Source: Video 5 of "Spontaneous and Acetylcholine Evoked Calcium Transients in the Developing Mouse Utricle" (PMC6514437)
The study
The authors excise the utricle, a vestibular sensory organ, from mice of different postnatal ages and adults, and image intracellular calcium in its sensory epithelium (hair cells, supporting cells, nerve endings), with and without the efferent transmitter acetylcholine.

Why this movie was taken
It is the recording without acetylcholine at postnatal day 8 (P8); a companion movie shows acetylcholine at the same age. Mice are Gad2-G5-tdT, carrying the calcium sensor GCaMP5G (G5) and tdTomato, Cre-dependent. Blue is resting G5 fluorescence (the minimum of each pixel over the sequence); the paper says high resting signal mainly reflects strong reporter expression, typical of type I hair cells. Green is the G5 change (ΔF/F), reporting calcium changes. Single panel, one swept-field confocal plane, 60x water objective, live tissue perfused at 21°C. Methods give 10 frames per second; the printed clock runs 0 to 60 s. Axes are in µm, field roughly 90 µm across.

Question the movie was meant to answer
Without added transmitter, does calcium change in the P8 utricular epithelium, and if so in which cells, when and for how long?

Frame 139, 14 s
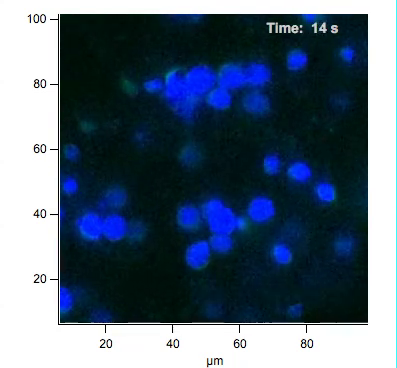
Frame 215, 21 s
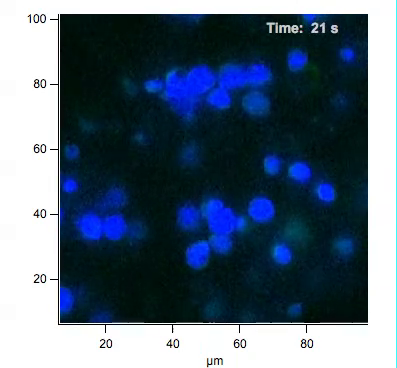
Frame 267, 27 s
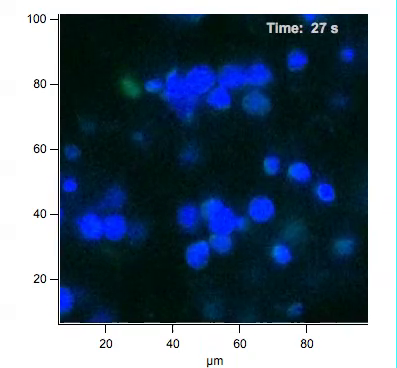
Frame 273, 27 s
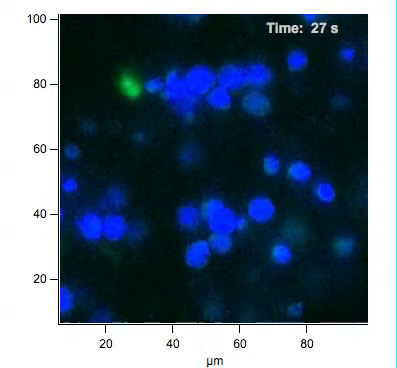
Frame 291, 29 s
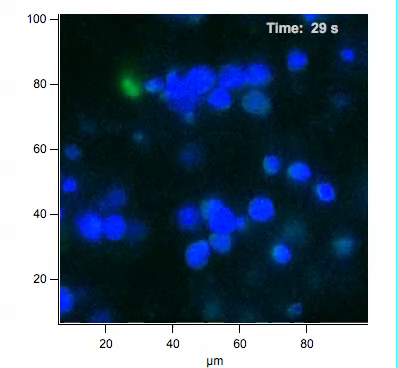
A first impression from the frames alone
One gap-following structure seems to fire in part or as a whole. The frames show a weak calcium rise at the lower edge of this cell near 15 s. A larger one fills the wedge and flank near 45-46 s, and the lower edge rises alone again near 49-50 s while the wedge does not relight. The signal lies in the gap and along the flank, has little resting G5, and does not fill the round body. A supporting-cell process or a calyx would have such a shape. If all three events belong to one structure, it can confine calcium to one end and at other times recruit its whole length. That would be compartmental signalling next to a hair cell at an age when calyces are still forming. Two adjacent structures that fire independently would look the same.

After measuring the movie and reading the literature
One or two calcium sites beside one cell
Three calcium flashes beside one cell in the developing balance organ peak at two spots about 7 micrometres apart that can light separately, and the movies cannot settle whether these are two neighbouring structures or two ends of one.

The deciding tests come first: a z-stack with markers and blockers cannot be run on these files, so whether this is one structure or two stays open. Everything below concerns one site in one P8 utricle.

The three calcium rises are real (3 of 3). The lower edge brightens near 15 s (E1) and 49 s (E3). Between them, near 45-46 s, the wedge and flank brighten strongly and the lower edge also rises (E2). Two details of the first description do not hold: the wedge region overlaps high resting signal, and the round body also rises somewhat.

E1 and E3 come from the same patch (map correlation 0.91). E2 peaks about 6.6 um away. The lower patch lit without the wedge in 2 of 3 events; both lit in 1 of 3.

Is E2 the whole and E1/E3 a part? The answer depends on how overlap is drawn. At half of each event's own maximum, E2 and the lower patch hardly overlap (IoU 0.04-0.07). At a common absolute level, E2 covers 91-92% of it, at similar strength. E2's lower rows also follow the flank's time course (r 0.98). These results speak for one structure or close co-firing. Against full recruitment, the faint far rim seen in E1 and E3 is missing from E2 (4.5, 4.5 and 0.6).

Video 6 shows the same cells (registration 0.98). The wedge lit there with little excess at the lower patch, which followed about a second later with a pattern like E1 and E3 (r 0.71). This shows separable onsets, under wash and possible focus change, but not separate cells. In E2 the order looks opposite: the wedge top lagged by about 0.3 s, roughly 27 um/s, near the 25 um/s reported inside cochlear inner border cells. With compression and a wobble this is only suggestive.

I favour two adjoining, overlapping structures (about 60%) over one structure with two zones (about 30%). Glare explains the lower part of E2 less well, because the signal points downward.

The source paper describes such domains against hair cells and says it cannot assign localized events to the hair cell or its neighbour; Figs 2-8 show no plot of this site. What is new is one example of two neighbouring peaks that light separately. Cell type, mechanism and developmental meaning are untested.

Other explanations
1. One calyx or supporting-cell process with two zones, about 30%. For: E2 covers 91-92% of E1/E3 at >8; matched time course (r 0.98); half-rise earlier at y 106-112 (447.0) than at y 76-82 (450.3), about 27 um/s. Against: far rim not lit in E2; in Video 6 the order is the reverse (wedge first, lower about 1 s later); E3 follows E2's peak by about 4 s, whereas the paper describes refractoriness after a P5 transient. The E2 timing is near frame resolution and contaminated by wobble and compression.
2. E2's lower signal is glare from the wedge, about 7%. A broad halo fits much of it, but at equal distance the signal is 14-17 downward and about 2 upward, and the wedge in Video 6 gave little there. Focus and wash differ in Video 6.
3. Noise, drift, wobble or compression, under 3%.
An out-of-focus cell body as the lower patch is not excluded; it would be a form of the two-structure reading.

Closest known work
PMC6514437 (opened): nearest. Same movies; spontaneous transients in complex domains against hair cells, cell type unresolved, and wider spatial extent with ACh in some P533 cells. Left as new: only this one site's two peaks lighting separately.
PMC8455828 (passages opened): same reporter line in neonates; waves of about 25 um/s inside cochlear inner border cells (abstract: cochlear and vestibular support cells), putative calyx responses to ATP, no propagation between adjacent vestibular support cells. In the passages read it does not address part against whole firing.
Abstracts only, not opened: PMC12852067 (calyx channel microdomains), PMC8216559 and PMC8533159 (astrocyte process microdomains).

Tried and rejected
My first version treated the small half-maximum overlap as proof of two sites. Varying the cut-off showed this depends on the threshold, so I lowered that claim from 78% to 60%.
Nested-pair detection in six movies: dominated by drift or too few trustworthy pairs. First Video 6 scale was wrong; replaced in a check. Halo fit depended on the assumed width. I had set aside the late Video 6 lower rise as background; local controls show a real local excess of about 10 at frames 112-124, but wash, movement and focus still limit it. Whether Video 6's response was evoked by acetylcholine or spontaneous is not shown. In E2 the lag test put lower rows 1-2 frames ahead of the flank and the wedge top 2 frames behind: weak, for one structure.

